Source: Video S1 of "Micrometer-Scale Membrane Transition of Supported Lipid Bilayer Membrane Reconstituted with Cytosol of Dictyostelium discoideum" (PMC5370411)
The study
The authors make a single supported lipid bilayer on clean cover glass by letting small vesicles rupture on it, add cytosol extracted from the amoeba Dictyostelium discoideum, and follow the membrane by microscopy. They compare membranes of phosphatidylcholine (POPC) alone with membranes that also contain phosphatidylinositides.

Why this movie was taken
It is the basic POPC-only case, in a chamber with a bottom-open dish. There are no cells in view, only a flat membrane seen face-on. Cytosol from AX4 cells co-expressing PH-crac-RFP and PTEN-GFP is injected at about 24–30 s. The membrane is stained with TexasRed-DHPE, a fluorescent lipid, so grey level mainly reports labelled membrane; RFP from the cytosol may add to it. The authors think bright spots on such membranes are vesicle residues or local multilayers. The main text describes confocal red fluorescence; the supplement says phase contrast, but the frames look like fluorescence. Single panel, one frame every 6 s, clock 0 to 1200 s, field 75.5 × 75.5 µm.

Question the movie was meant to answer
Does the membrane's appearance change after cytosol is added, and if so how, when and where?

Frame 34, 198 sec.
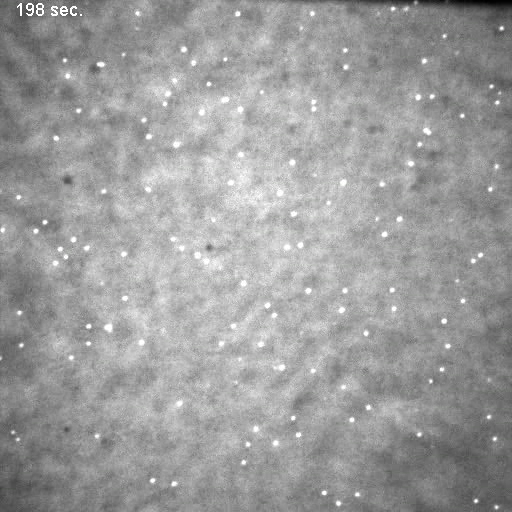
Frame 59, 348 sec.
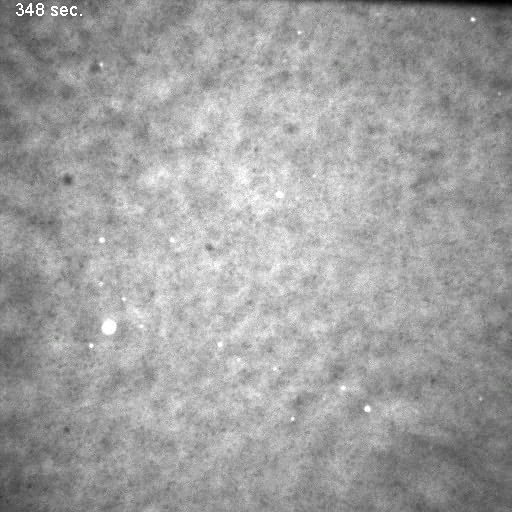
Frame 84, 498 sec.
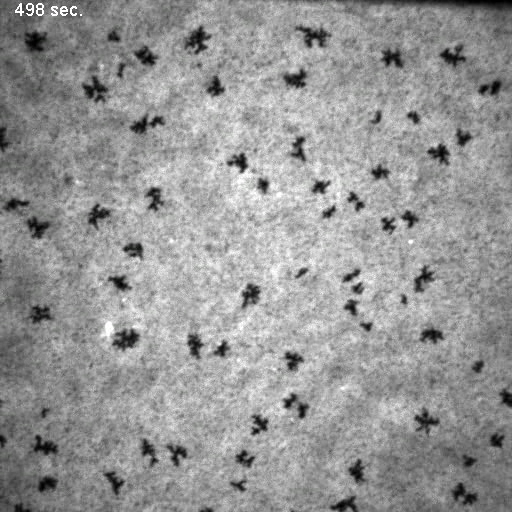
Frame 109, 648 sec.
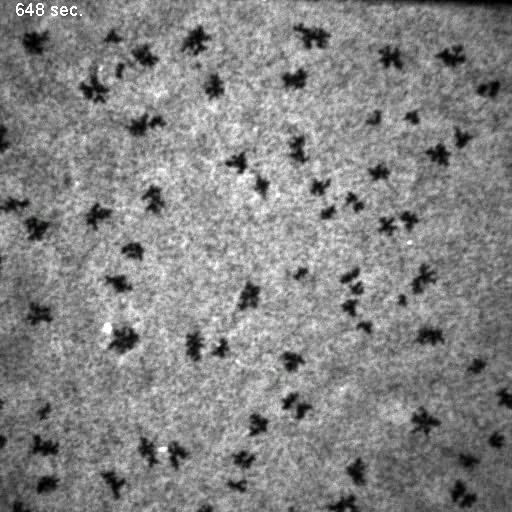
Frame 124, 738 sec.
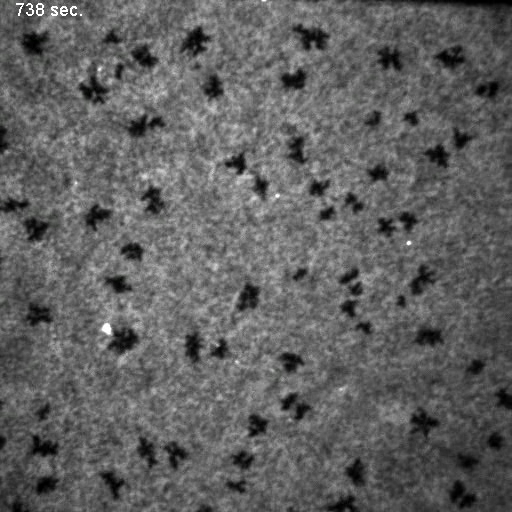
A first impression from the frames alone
Branched, lacy openings grow in a membrane expected to be fluid and never round up. Seen: compact marks at 444 s become many-armed, notched patches by 480-498 s, some with small brighter islands inside, and keep that outline to 1200 s. Established: line tension should round a free hole in a fluid bilayer. Inference: the front may advance by linking weak points in an uneven sheet (invasion-percolation-like), since arm width looks close to the scale of the fine grain. Alternatives are tip-focused lipid hydrolysis, pinned dewetting, or growth of a solid-like protein domain that excludes dye. The background does not mention such branched openings in plain POPC, so the mechanism is open.

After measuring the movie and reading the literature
Amoeba extract opens branched holes in artificial membrane
About seven minutes after amoeba extract touches a flat artificial membrane, dark openings grow as branched stars instead of circles, and in this one movie they tend to spread through slightly brighter membrane and leave slightly darker spots behind.

Not tested: whether the dark patches lack bilayer, whether the grain is protein, and what removes lipid. The movie carries neither topography nor a second channel, so no cause is shown.

A supported POPC bilayer should behave as a two-dimensional fluid, and a free hole in it should be round (established knowledge). The openings here are not. They start at 426 s, number 76 at 498 s and cover about 5% of the field at plateau. At 600 s, 55 of 67 are less compact than 95% of round discs pasted into the same texture. From 540 to 1200 s, 46 of 51 fill in slightly but only one approaches a disc. The first reader's 'islands' are mostly notches.

The reader proposed that the front links dark weak points. I compared, at equal distance from the front, membrane about to be lost with membrane spared. The link to earlier grain exists with the opposite sign: lost membrane had been about 2% brighter in 42 of 58 patches. The mean bias survives changes of normalisation, matching for distance from the nucleation point, and splitting the field; one stricter version is not significant patch by patch (36 of 58, p 0.09) though its mean is (z 4.5). It is absent in images from 48-156 s, appears in those from 306 s, and is gone in the last filling-in wave. Sixteen patches go against it. Nucleation points sit in slightly dim zones that were already dim at 252-294 s, so weak spots may still matter for where openings start.

The grain rises before patches, is skewed dark at that stage, persists for minutes and travels with the sample, not the camera. An immobile texture in a fluid dye layer suggests fixed structures. My best reading, at about even odds, is that cytosol makes small dye-poor obstacles that pin the opening edges. Inactivity after boiling and delay at 21 C, from the paper, suit an active protein such as an enzyme. A dye-excluding protein domain is not excluded. Grain alone is not sufficient: Video S2 develops it without patches.

Branched patches recur in Figs 5A, S1 and S4A. The paper reports them as pores, with timing and area, and its figures show the branching, but its text never mentions shape. Branched rupture is known from peptide-treated single bilayers and from double bilayers, where simulated pinning produces it. This is a new case of a known kind. What is left as new is the bias of the front toward brighter membrane, a small effect in one movie.

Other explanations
1. Invasion through weak, dark points (first reader), about 5% for front advance: opposite sign in 42 of 58 patches. If weak points were marked by brightness it would survive; nothing independent supports that. Nucleation in dim zones is not excluded.
2. Lipase or other enzyme eating from the edge without obstacles, about 18%. For: boiled cytosol inactive, delay at 21 C (paper), long lag then near-synchronous opening. Untested: no inhibitor or calcium data. Brighter membrane could simply be better substrate. Enzyme plus pinning is compatible with the best explanation.
3. Solid-like protein domain excluding dye, about 17%. For: branched frozen outline; bright-side preference could mean preferred composition. Against, weakly: almost no red signal in cores although PH-crac-RFP is in the cytosol. Green is published only as a field-averaged depth profile (Fig 4C).
4. Tension-driven fractal rupture as in double bilayers, about 7%. Growth takes about 100 s and cores are about 87% dark on the display scale, so a labelled second bilayer beneath is unlikely; black level unknown.
5. Annexin-type rolling or folding, about 2%: known on anionic membranes with calcium; no bright rolls border patches.
6. Camera, focus, bleaching or threshold artefact, about 1%.

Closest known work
Nearest: PMC8219408 (opened in passages). A designed peptide makes branching, persistent ruptures within minutes in single supported bilayers. Same: additive-induced, branched, arrested. Differs: anionic bilayer, AFM scale, half-bilayer depth, upper leaflet only; here micrometre arms, POPC, crude cytosol, near-complete dye loss.
PMC5102442 (opened in passages): floral and fractal ruptures in spreading double bilayers; simulated pinning with shear stiffness makes pore edges branch. Differs: distal bilayer, tension, no cytosol.
PMC6037701 (opened in passages): annexin-made holes, folds and rolls in POPC/POPS patches.
PMC4429478 (opened in passages): same group, cytosol buckles multilayer patches; no branched holes in the passages read.
PMC4444833 (abstract only): lipopolysaccharide makes voids in supported bilayers.
Left as new: that the branched front, in this one movie, is biased toward brighter membrane in grain formed after cytosol. Phospholipase searches found no matching open paper; abstracts only, so weak.

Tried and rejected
Dark-first advance: opposite sign. The bias is not explained by normalisation scale, distance to the nucleation point, one half of the field, or old illumination texture. A farther-shell test (4-7 px) had a positive single-shift control (0.006-0.009) and was replaced by 400-shift nulls. Sign test under wider background plus seed matching is not significant (36 of 58, p 0.09). First seed-brightness test returned NaN; the later profile shows dim surroundings already at 252-294 s. Seeds on earlier bright spots: 4 of 74 within 4 px; median 16.6 px against 21.1 random (95% 17.6-24.7), a weak association only. Seed spacing 4.93 um against 4.51 random (3.97-5.06): no regularity. Frame 11 of Video S2 gave false dark objects because it is nearly black.

